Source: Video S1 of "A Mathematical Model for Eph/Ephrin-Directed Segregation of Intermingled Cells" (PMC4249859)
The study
EphB2 is a cell-surface receptor and ephrin-B1 is its ligand, carried on the surface of other cells, so they signal on cell-cell contact. The authors mix cultured human HEK293 cells carrying one or the other, film them, and compare the films with a computer model of cell movement, division, adhesion and repulsion.

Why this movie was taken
It is the basic live recording to compare with the simulation. EphB2 cells also carry membrane-targeted GFP (green); ephrin-B1 cells are unlabelled and visible only in bright field. About one EphB2 cell was mixed with three ephrin-B1 cells, on a fibronectin-coated slide. Single panel: bright field merged with green fluorescence. The caption gives one frame every 20 min over 49 h, shown at 3 frames per second; the file has 217 frames, which does not fit both figures, so the exact time of each frame is unsure. No clock or scale bar is printed.

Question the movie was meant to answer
How are the two cell types arranged relative to each other over time, and does that arrangement change?

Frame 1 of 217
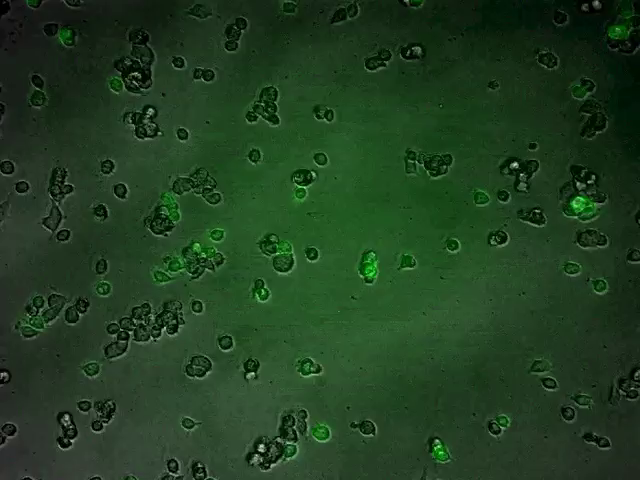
Two populations of HEK293 cells share a fibronectin surface: EphB2 cells, marked by membrane GFP, and roughly three times as many unlabelled ephrin-B1 cells. Both proteins are membrane-anchored, so they signal to each other only where opposite cell types touch. In other work, ephrin binding clusters EphB2 and activates its kinase, which acts through Rho-family GTPases on actin and adhesion, often making the cell retract; the ephrin-B1 cell can receive a reverse signal too. In a similar HEK293 system like cells also repelled each other, but more weakly, and N-cadherin limited that repulsion and allowed like cells to cohere (PMC5550979). The experiment asks whether such local encounters, together with migration and division, change how the two populations are arranged.

At present the cells look recently plated. Most are still round and have barely spread on the fibronectin, while a few have flattened into angular or tapered shapes. They are sparse, lying singly or in small clumps with wide bare substrate between them, so most cells cannot yet meet the other type. Several clumps already contain GFP-positive cells against unlabelled ones, and elsewhere a few EphB2 cells touch each other or sit alone. These groupings probably reflect incomplete dissociation and chance settling, so they are not yet evidence of sorting. Uneven background fluorescence makes dim EphB2 cells hard to tell from ephrin-B1 cells.

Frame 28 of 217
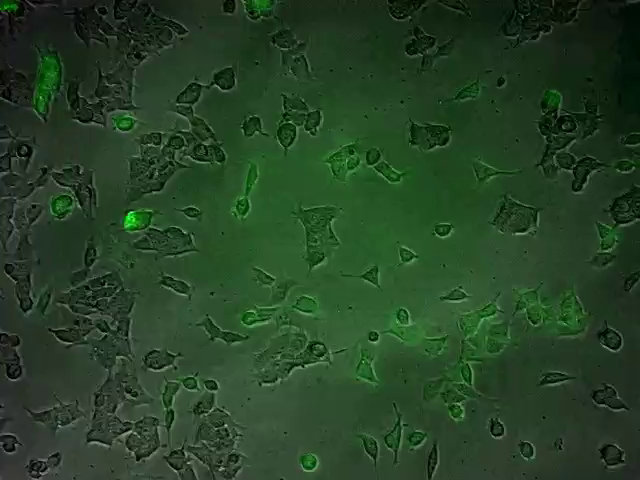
The cells have attached and become motile, and the first signs of segregation appear. Integrin binding to fibronectin probably drives the spreading: round cells have flattened into angular or spindle shapes with thin protrusions, many by about a third of the way through this interval (the whole interval is roughly 6-9 h). Clumps have opened into flat islands, several almost entirely unlabelled, suggesting that ephrin-B1 cells cohere, perhaps through cadherins.

EphB2 cells are becoming scarcer inside these islands. One mixed clump quickly resolved into an unlabelled cluster with elongated GFP-positive cells beside it; another kept GFP-positive cells inside for longer, but is now an unlabelled sheet. Elsewhere EphB2 cells have gathered in a loose, spread group, while a few sit bright and compact near unlabelled islands.

Contact-triggered EphB2 retraction would explain this, but chance migration could contribute, and uneven background may hide dim EphB2 cells. Rounding itself brightens membrane GFP, and could also reflect mitosis. Sorting is partial, since mixed contacts remain.

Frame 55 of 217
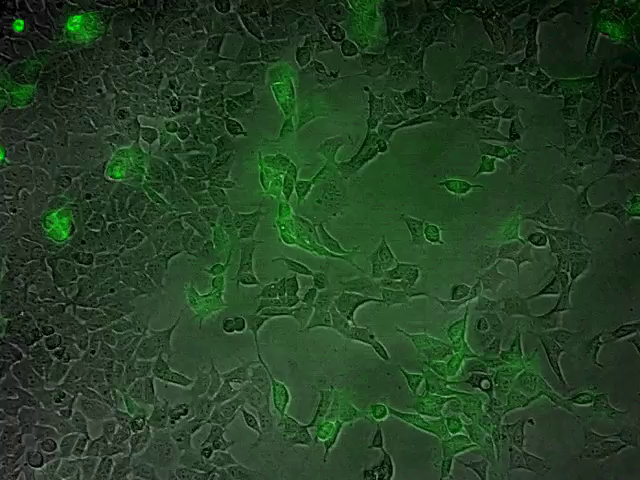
The ephrin-B1 population is closing into a continuous sheet, and EphB2 cells are being left in small enclosed pockets or along its open margin. On the crowded side, separate unlabelled islands merged largely by mid-interval, then the sheet kept advancing. HEK293 cells usually double in about a day, so division alone is probably too slow for this 6-9 h; spreading and migration, perhaps from outside the field, likely contribute.

Several EphB2 cells there were angular and spread before the sheet closed; afterwards, GFP-positive cells appear as compact, smooth-edged patches. These patches persist too long for mitosis alone, favouring EphB2-driven contraction at ephrin contacts, although crowding could also compress them. One round EphB2 cell became a doublet, consistent with division.

Where space remains, EphB2 cells stay elongated, forming strands ahead of the sheet and a loose network. Segregation is clearer but local: enclosed patches have not joined, and unlabelled cells still border or mingle with the network.

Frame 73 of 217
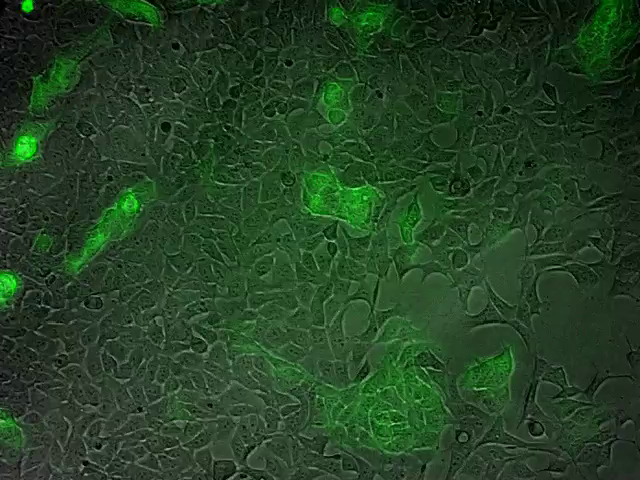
Enclosed EphB2 cells are now finding one another, so segregation has moved from exclusion to coalescence. In the closed sheet, one compact EphB2 patch extended a tapering process, lengthened through the ephrin-B1 cells and met a second patch about halfway through this interval (roughly 4-6 h); the two then consolidated into one strand. This revises my last note: enclosed patches can join, and their compact shape is reversible, so they are not simply trapped or permanently contracted.

Near the shrinking gap, two further EphB2 groups joined late. The loose network gathered early into a close-packed, rounded island with few obvious unlabelled cells inside, and an EphB2 strand now reaches its edge.

Probably, ephrin contacts destabilise EphB2 protrusions while contacts between EphB2 cells last, perhaps through cadherins, so chance meetings become permanent. Flow of the sheet into open space could also carry patches together; directed attraction is not shown. Several small patches remain isolated.

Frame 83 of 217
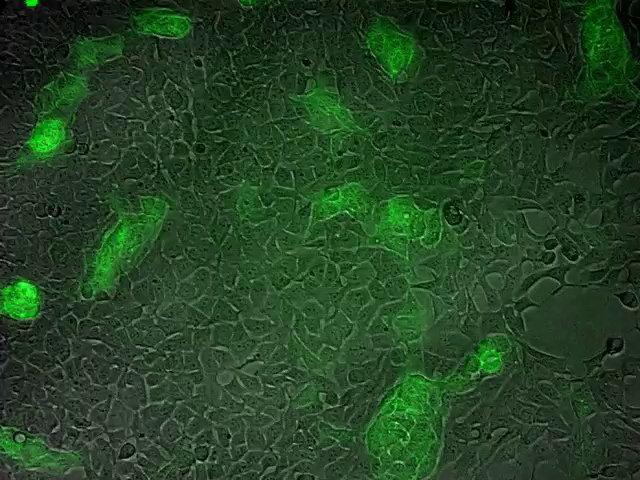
Closure of the ephrin-B1 sheet is now compacting the EphB2 groups, while their joining proves less permanent than I suggested. As open substrate disappears beside it, the large EphB2 island narrows within the first half of this interval (roughly 2-3 h in all) and gains a smooth edge. The neighbouring fan-shaped EphB2 group touches it through a process, then contracts abruptly, in a single 14-20 min frame step, into a small bright cluster on a thin neck. Ephrin-triggered actomyosin contraction, cohesion between EphB2 cells and crowding could each contribute, but the two round cell outlines in the cluster also fit rounding for division.

Joining continues: a spindle-shaped EphB2 cell merges early with the central patch, and a bright patch meets a nearby strand end-to-end. But the central group then thins and nearly parts in two, and by mid-interval a faint EphB2 cell at the island's edge has pulled away from it, leaving at most a fine contact. EphB2 contacts can therefore loosen, probably under traction or tissue flow. Patches on the crowded side drift toward the shrinking gap, and the cells around them move the same way, supporting flow of the sheet.

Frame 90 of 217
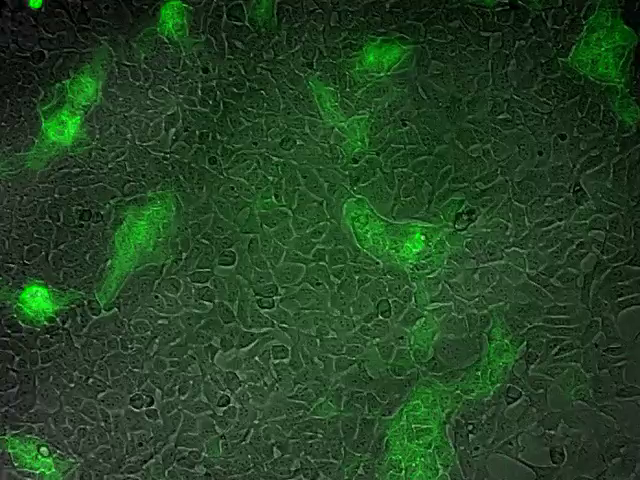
The EphB2 groups are still remodelling inside a nearly closed ephrin-B1 sheet, and cohesion is winning over separation at the centre. The two lobes that had almost parted re-engage early and by about mid-interval (roughly 1-1.5 h in) form one group, which becomes a smooth-edged crescent. The loosening I described was therefore transient; a remaining bridge or renewed protrusion could have restored contact.

The bright EphB2 cluster on a thin neck spreads again, and its neck thickens into a broad arm of the large island. This happens while ephrin-B1 cells cover nearly all the adjoining open substrate, so crowding alone does not explain its earlier contraction; cells flattening after division would fit as well. Faint EphB2 cells briefly link the island and the central group: a thin process reaches the central group from the first frames, and the faint cell also meets the island around mid-interval. By the end it hangs from the central group by a thin column and has largely let go of the island.

Elsewhere, a long strand shortens into two bright lobes and draws away from a neighbouring patch. A compact EphB2 patch sends fine processes toward the tapering tail of another, but contact is not clear. Probing and traction probably drive these rearrangements, with sheet flow also contributing.

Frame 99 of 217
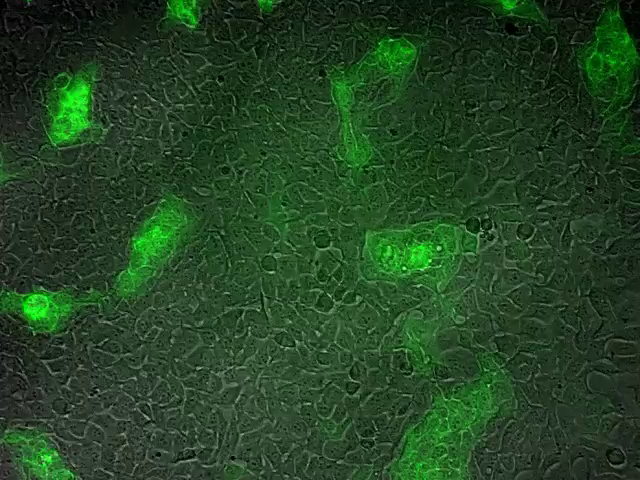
The ephrin-B1 sheet is now virtually continuous, and the EphB2 groups keep making and breaking connections within it. Near the top, the thin EphB2 strand meets the neighbouring bright patch in roughly the first third of this interval (about 2-3 h in all). The join then holds as one arched strand, another coalescence between enclosed groups.

The opposite happens to the two-lobed strand. Its trailing tail stretches thin and parts from the body late, while the body shortens into a bright block. Cortical tension drawing cells together probably overcame this weak link, with sheet movement perhaps adding pull.

The probing patch reaches its neighbour's tapering tail early, but the two do not merge. The tail shortens and broadens while the patch's process lengthens alongside it, so touching alone does not guarantee fusion of groups.

The central crescent first extends its horns; one points toward the lower end of the arched strand, and a fine line appears to span the gap near mid-interval. No join follows: the horns are drawn in and the group becomes a compact block, while the large island absorbs its arm into a smooth-edged band. Both fit cohesion between EphB2 cells plus contraction at ephrin boundaries. Faint EphB2 cells between them still form no firm bridge.

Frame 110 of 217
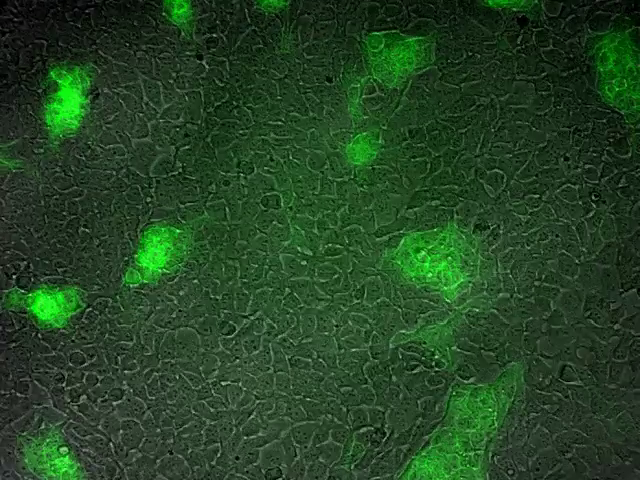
EphB2 groups are now mostly rounding up individually rather than joining, as the closed ephrin-B1 sheet fills the spaces between them. The probing patch withdraws its process by about mid-interval (the whole interval is roughly 2.5-4 h). Its neighbour first narrows into a body with a tapering tail, then draws most of that tail in late, leaving unlabelled cells between two compact, bright groups. Their brightening probably reflects thicker cells with more membrane stacked in the light path, rather than more GFP.

The arched strand is less secure than I suggested: its lower lobe rounds up late as the connecting arm thins and fades, while its upper end spreads. A thin bridge may remain.

Shared cortical tension and EphB2 cohesion could shorten exposed boundaries, while ephrin-triggered retraction or crowding could remove processes. Compaction is not uniform, however. Faint EphB2 cells spread as a fan between the central group and large island, which extends a pointed corner, yet no firm bridge forms.

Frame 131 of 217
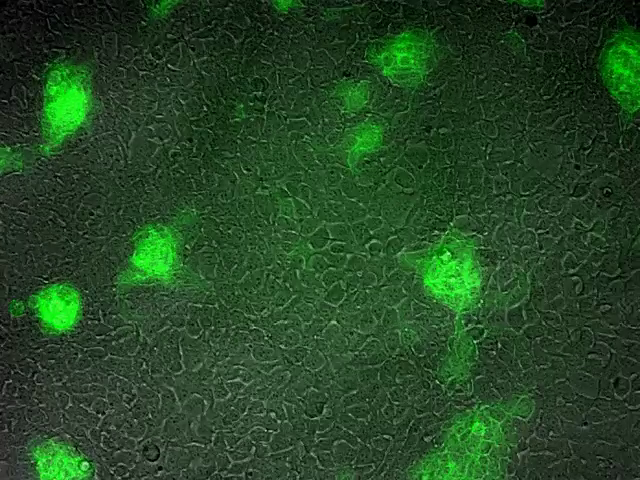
The EphB2 groups keep compacting inside the closed ephrin-B1 sheet, and thin links now either fail or are drawn out by tension. The central group contracts within the first third of this interval (roughly 5-7 h in all) into a dense, bright cluster, then mostly holds that form. The faint fan below it gathers into a strand whose contact with the cluster stays faint until the last quarter, when a thin but definite neck forms. The large island's pointed corner blunts late, leaving a gap to this strand.

The arched strand first keeps its arm, then separates in the second half into three groups. Contraction at ephrin boundaries probably pulls EphB2 cells toward the thicker masses until narrow links break, although sheet movement could also stretch them.

New contact still occurs on the crowded side, where the large patch puts out a tail that meets the EphB2 group beside it by about mid-interval and stays joined. The formerly probing patch rounds into a smooth ball and sheds a small EphB2 fragment. Its neighbour stays compact but puts out thin, spread processes, so protrusion continues. Fewer groups merge than before, perhaps because crowded ephrin-B1 cells now limit encounters.

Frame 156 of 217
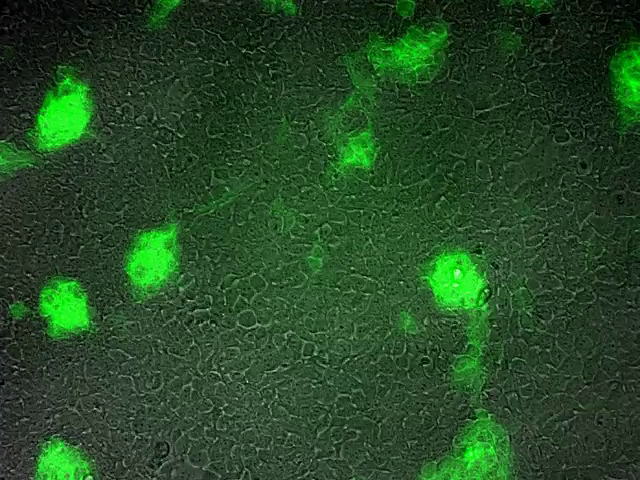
The EphB2 groups continue to contract into dense clusters, yet they still reach through the packed ephrin-B1 sheet and rebuild links. The central group loses its spread edges and becomes a bright ball by about two-thirds of the interval (roughly 6-8 h in all). Its attached strand persists, and late on the large island narrows and sends a tip toward it, until a thin, faint thread spans the gap I described.

The arched strand's separation was also reversible: its middle group thins into a faint network from about mid-interval, reconnecting the compact lower group with the spreading upper one. The formerly probing patch's neighbour withdraws its lower processes early, while a short extension on its far side becomes a long, thin strand, either a protrusion or a migrating cell under tension; the strand's root is already fading at the end.

Elsewhere, the large patch on the crowded side draws in the tail that joined it to the group beside it, leaving the two in narrower contact. EphB2 cohesion and ephrin-triggered contraction probably maintain compact bodies, while protrusions still sample new contacts, so crowding has not stopped encounters.

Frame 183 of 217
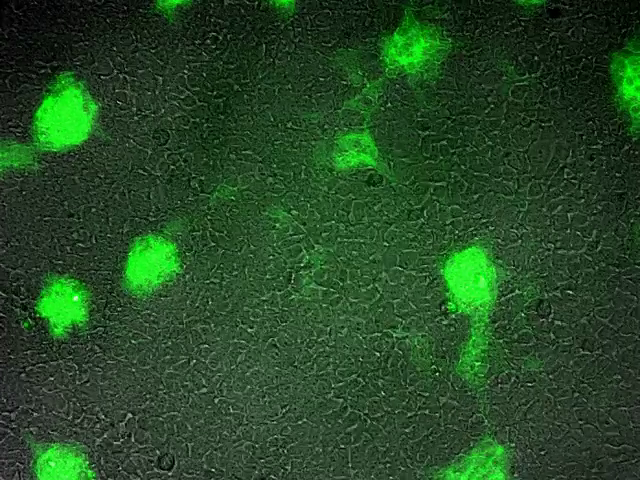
The segregated pattern is settling: large EphB2 groups hold their places as compact bodies in the ephrin-B1 sheet, and change is mostly confined to their edges and thin links. The long strand I described breaks from its patch within the first fifth of this interval (roughly 6-9 h in all). Its outer part remains as a faint, isolated EphB2 remnant while the patch rounds up. This fits a cell or process stretched until its weak attachment failed, rather than a lasting bridge.

The strand below the central ball behaves differently. Its neck narrows by mid-interval, then thickens late as the strand shortens and brightens, probably because cohesion draws its cells toward the ball. Meanwhile the large island withdraws its tip; the thin thread between them lasts through the first fifth, then flickers and has almost gone by the end, so that link did not mature.

The upper group contracts into a star shape, yet its faint network to the lower group persists. Scattered dim EphB2 cells still sit among ephrin-B1 cells, so sorting remains incomplete, possibly because crowding limits encounters.

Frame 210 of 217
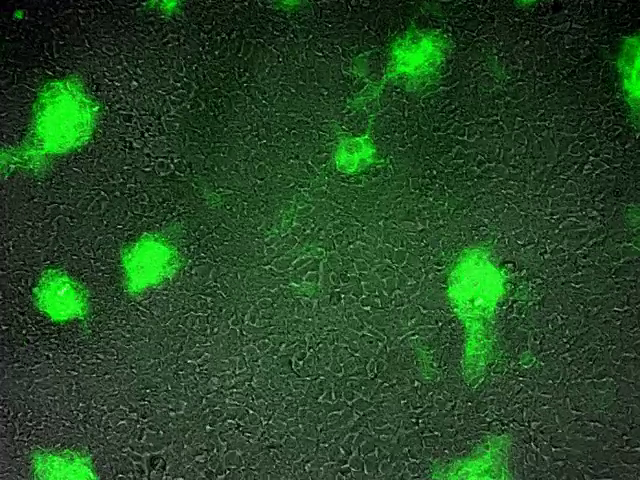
The segregated pattern is now close to a steady state: over roughly 6-9 h the large EphB2 groups keep their positions and compact shapes within the ephrin-B1 sheet, while remodelling continues at their edges. Cohesion can still rebuild links. The strand beside the large patch nearest the sheet's crowded side only just meets it at first, then gains a clear bridge by mid-interval that has broadened by the end.

Below the central ball, the strand's neck thins again before thickening late, but the strand is hardly shorter. Its absorption is therefore slower and less certain than I implied. The large island's fine thread toward it is no longer visible. The arched strand's lower group rounds up, yet a thin link to the upper group persists.

Probably, contraction at ephrin boundaries and EphB2 cohesion keep the groups compact, while crowding limits encounters between distant ones. Dim EphB2 cells remain scattered, so the system has settled into separate clusters rather than complete sorting.

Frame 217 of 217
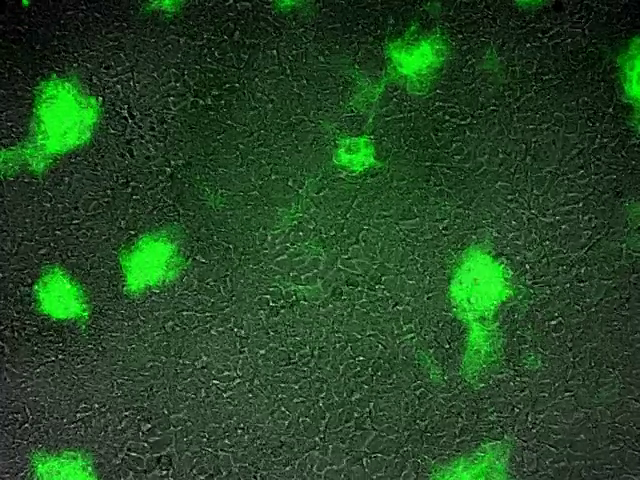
The segregated pattern holds over these last 1.5-2.5 h: the EphB2 groups stay separate within the ephrin-B1 sheet, and none visibly merges or splits. Their edges remain active. The patch I called a smooth ball tapers toward a fine process that it had already put out before this interval, while its neighbour's thin fringe facing away from it becomes slightly more conspicuous. The strand below the central ball is not absorbed, the broad bridge near the crowded side persists, and the thin link to the arched strand's lower group is fainter but not clearly broken.

Overall, the arrangement changed from scattered, mixed contacts to EphB2 clusters in a continuous ephrin-B1 sheet, mostly before the late slowdown. Contact-triggered repulsion plus EphB2 cohesion probably explains this, with the larger ephrin-B1 population forming the surrounding phase. This movie alone cannot separate signalling from adhesion differences or crowding; that needs signalling-deficient controls. Dim EphB2 cells remain scattered, so sorting is incomplete.

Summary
EphB2 and ephrin-B1 are both membrane-bound, so these HEK293 cells signal to each other only where opposite types touch. In other work, ephrin binding activates EphB2, remodels actin and can make cells withdraw. Times below span the two readings of the caption.

At the start, cells were round, sparse and partly in mixed clumps. By frame 28 (6-9 h) they had spread and begun to segregate. By frame 55 (12-18 h) a spreading ephrin-B1 sheet was enclosing EphB2 pockets. By frame 73 (16-24 h) EphB2 groups were coalescing, and by frame 90 (20-30 h) bare substrate was nearly gone. The groups then contracted into compact, bright bodies, mostly formed by frame 156 (35-52 h), while thin links broke and re-formed. From about frame 183 (41-61 h) to the end (49-72 h), large groups largely held position.

Contact-triggered repulsion and EphB2 cohesion probably drove this, with sheet growth, flow, tension and crowding contributing. A study of similar HEK293 mixtures favoured repulsion and found no increase in actin cables at the EphB2 border (PMC5550979).

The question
The arrangement does change. EphB2 cells go from scattered singles and mixed clumps to separate, compact clusters within a continuous ephrin-B1 sheet. The movie answers this clearly for the overall pattern: frame 1 shows the mixture, frames 73 and 99 show coalescence and enclosure, and frames 156 and 217 show compact clusters that persist.

It answers only partly how complete and final the sorting is. Dim EphB2 cells remain scattered, uneven background may hide others, groups move across the field's edge, and timing is uncertain. It does not show the cause. That needs altered EphB2 signalling and cadherin depletion; in similar mixtures, kinase-inactive EphB2 cells still segregated, and N-cadherin knockdown left smaller clusters (PMC5550979).

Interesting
1. Dim EphB2 cells stay scattered among ephrin-B1 cells (frames 99-217). They may carry less receptor and repel weakly, but GFP need not report EphB2 level. One beside the central ball brightened sharply as it rounded (frames 154-155) and dimmed as it spread, so flatness explains part of the dimness. Confidence in weak repulsion is low. Test by sorting cells by measured surface EphB2 before mixing.

2. EphB2 groups brighten as they contract, and may be piling into mounds, as EphB2 cells do at borders in similar cultures (PMC5550979). Thickening alone is not enough: GFP area stays near 15% of the field from frame 91 to the end, while summed signal rises about 1.7-fold, and single groups followed from frame 100 to 156 gain about 1.5-fold or more. Division within groups, recruitment or rising GFP per cell probably adds. Test with confocal stacks, nuclear counts, a volume marker and myosin inhibition.

3. Links between EphB2 groups are reversible. The arched strand split and reconnected, a thread to the large island formed and was lost, and one touching pair never fused. Final cluster size may therefore depend on link survival as well as encounter rate. Reversibility is fairly certain; the mechanism is not. Test by tracking link lifetimes with labelled cadherin, at different cell densities and with adhesion perturbed.

